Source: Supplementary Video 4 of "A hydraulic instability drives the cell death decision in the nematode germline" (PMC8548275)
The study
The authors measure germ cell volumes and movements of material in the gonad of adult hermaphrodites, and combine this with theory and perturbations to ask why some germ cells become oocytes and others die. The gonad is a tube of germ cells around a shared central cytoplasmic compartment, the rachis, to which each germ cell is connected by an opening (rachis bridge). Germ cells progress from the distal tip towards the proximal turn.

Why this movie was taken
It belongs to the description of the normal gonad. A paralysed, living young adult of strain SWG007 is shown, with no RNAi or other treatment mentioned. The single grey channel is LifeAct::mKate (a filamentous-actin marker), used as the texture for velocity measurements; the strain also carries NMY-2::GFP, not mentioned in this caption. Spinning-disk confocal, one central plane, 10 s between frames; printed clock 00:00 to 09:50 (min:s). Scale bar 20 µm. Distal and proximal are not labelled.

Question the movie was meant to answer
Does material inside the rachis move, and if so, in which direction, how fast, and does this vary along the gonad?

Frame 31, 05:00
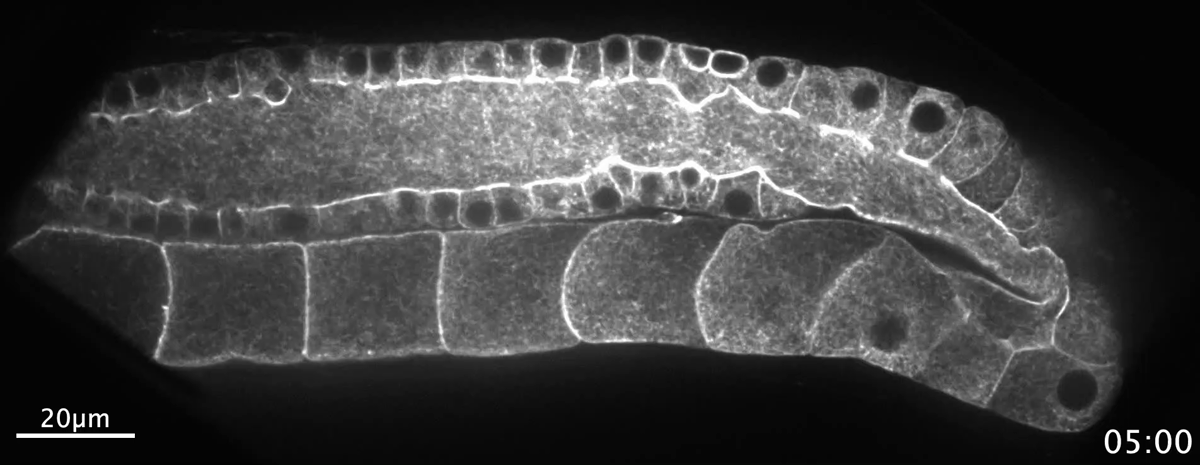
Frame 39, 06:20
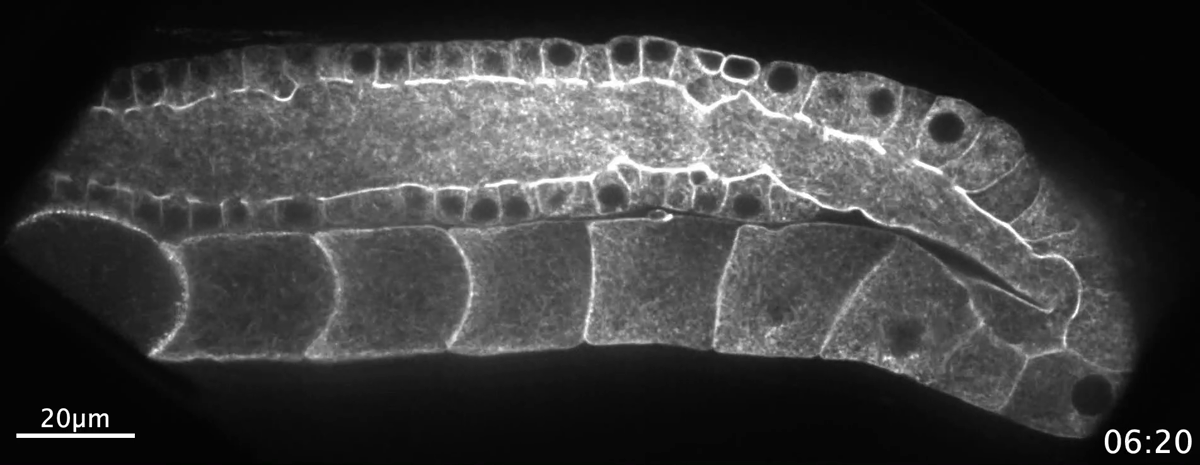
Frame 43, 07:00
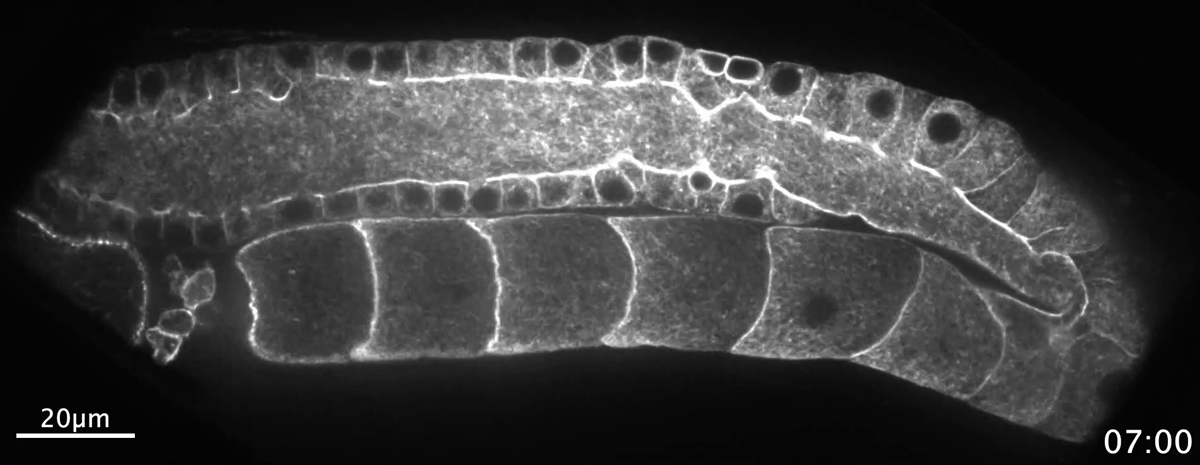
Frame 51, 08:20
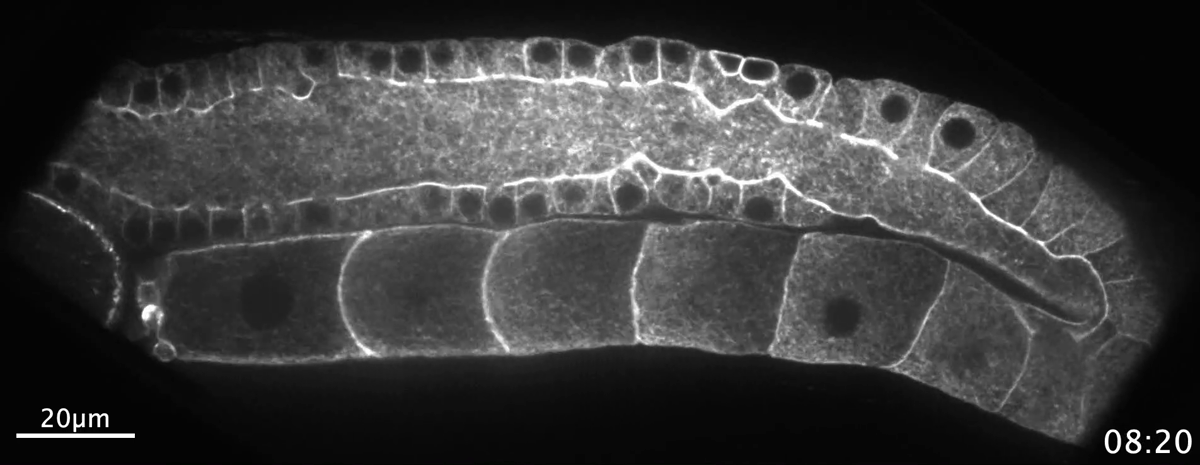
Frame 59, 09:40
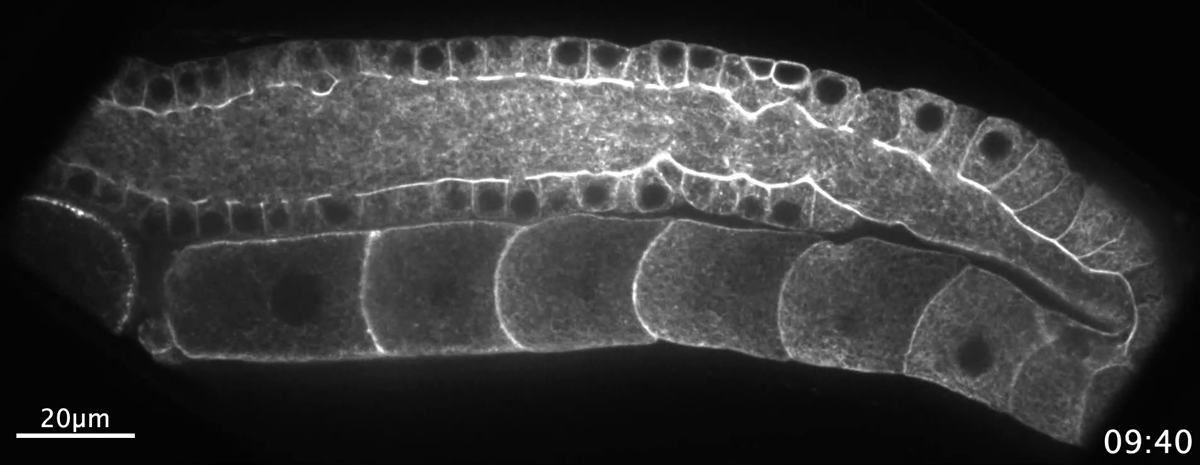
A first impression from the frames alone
Rachis streaming near the bend falters while the oocyte row recoils, then recovers. Seen in frames (speeds from my notes): tissue-relative flow near the bend falls from about 0.05 µm/s to about 0.02 µm/s and stops or briefly reverses at the rachis end around 06:40. The narrow part upstream still moves at about 0.03 µm/s, and full speed returns by about 08:20-09:40. The dip coincides with older oocytes bowing and recoiling toward the bend. Inference: back pressure from the oocyte row may gate the rachis flow, so streaming would depend on the state of the proximal gonad and not only on germ cells. A speed averaged over this window would mix two states. This is one event, and a plane shift at the bend could contribute.

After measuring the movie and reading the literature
Gonad flow near the bend stalls during ovulation
In the one worm and one ovulation-like event filmed, cytoplasm flowing towards the growing eggs nearly stopped beside the bend of the gonad for about a minute while the row of older eggs was pushed back, kept moving further upstream, and then recovered; the cause was not tested.

Growing oocytes in the worm gonad are fed by cytoplasm streaming along the rachis to the bend, which the source paper treats as a steady flow. This movie happens to include one event that looks like an ovulation: at about 06:30 the egg at the left edge separates, and the remaining row is driven towards the bend before swinging back. Everything below rests on that single event, in one animal and one plane. Repetition, volume imaging, pressure and sheath perturbation could not be tested.

I measured lumen speed relative to neighbouring wall tissue, with a method that recovers imposed shifts. Beforehand the bend flowed at 43-50 nm/s. Between 06:40 and 07:30 it fell to 15±5 nm/s at 32-44 µm from the end and to 0±3 at 22-32 µm, then returned to 58 and 50. The narrow part, 68-81 µm from the end, did not slow (30 to 36 nm/s). The flow profile flattened across the lumen and reformed. Kymographs show upright streaks at the bend while upstream streaks keep slanting. Brief reversal nearer the end rests mainly on one frame pair and is not established.

The stall is not a reference-frame effect, since lab-frame speed falls too, although the two walls disagree on how far. A focus shift is the serious artefact: texture contrast rose and the bend narrowed by 5-15%. In a round tube that would cost at most about 10-28% of speed, and the bend was just as narrow after the flow had recovered. An earlier slow spell at frames 7-12 lies in blurred frames with no row movement; I cannot fully dismiss it.

The first reader was right about the dip and underestimated its depth. The cause is inferred. The row moves about 30 s before the flow drops, slowing is graded from the outlet, and the loop compartment looks squeezed. Back pressure or pinching at the outlet fits best. Against it, row speed does not significantly predict flow outside the event, and no widening was seen to store the continuing inflow. The wide upstream part narrowed and sped up, so direct sheath squeezing remains possible. 'Gating' is too strong.

The paper does not report or plot this: its flux is averaged over 10 gonads and assumed steady. Ovulation is known to move the whole germline back and forth (PMC6224597); what is left as new is the tissue-relative stall near the bend. Two older streaming papers could not be read. No other movie opened can test it (0 of 3).

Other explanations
1. Focus shift out of the rachis core (about 13%). For: contrast rise, narrower bend, structures changing at f42-43. Against: in a round tube the 5-15% narrowing costs at most about 10-28% of core speed, not 70-100%; the bend was still as narrow at f49-57 when speed had recovered; a clear plane jump at f22-23, which narrowed the bend by about 1 µm, left speed near 40-45 nm/s. No volume data to settle it.
2. Direct sheath contraction squeezing the bend or changing actomyosin (about 17% as main cause; may act together with the first). For: the wide upstream part narrows and speeds up at the same time. Against: none decisive; the sheath is not labelled.
3. Wrong tissue reference (about 2%). Lab-frame lumen speed also falls, from about 50-95 to 0 (32-44 µm) and -24 (22-32 µm) nm/s. The two walls disagree, but both references give a stall or more.
4. Compression or blur pinning (about 3%). No 8-px blockiness and lumen texture moves with tissue rather than pixels. The f7-12 spell may be of this kind, since its images are blurred and correlations low.
5. Outlet sealing by an oocyte, by coincidence (about 5%). Against: recovery within 1-2 min.

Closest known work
Nearest opened: PMC6224597 (Priti et al. 2018, passages). It states that sheath contraction at ovulation moves the whole germline back and forth, subtracts gonad movement from streaming, and cites that the streaming force arises in or near oocytes. Same: displacement and tissue-relative method. Left as new: tissue-relative flow near the bend stalls in 1 ovulation-like event while upstream flow continues.
PMC8548275 (source, opened): same flow, steady profile only.
PMC11376560 (opened passages): suggests lack of ovulation may raise gonad pressure; suggestion only.
PMC13487542 (opened passages): time-averaged distal streaming, no ovulation.
PMC5148669 (opened passages): ovulation sequence, no rachis flow found.
PMC6473838 (opened): no match for streaming or rachis.
Not read: Wolke et al. 2007 (not found by search) and Nadarajan et al. 2009 (the id tried was not in the open collection). Either could mention this.

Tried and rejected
Focus change as full explanation: unlikely on width limits, persistent narrowing after recovery, and the f22-23 jump. Tissue reference: rejected. Compression pinning: rejected for the main event, not for f7-12. Row-flow coupling outside the event: tested, not significant. Storage by widening: looked for, not seen in the plane. Automatic width in the last 7-14 µm jumps to 12 µm and was not used. Lag-2/3 tracking loses moving flow and was used only for the standstill. Other movies unsuitable. First velocimetry run failed on an array edge.

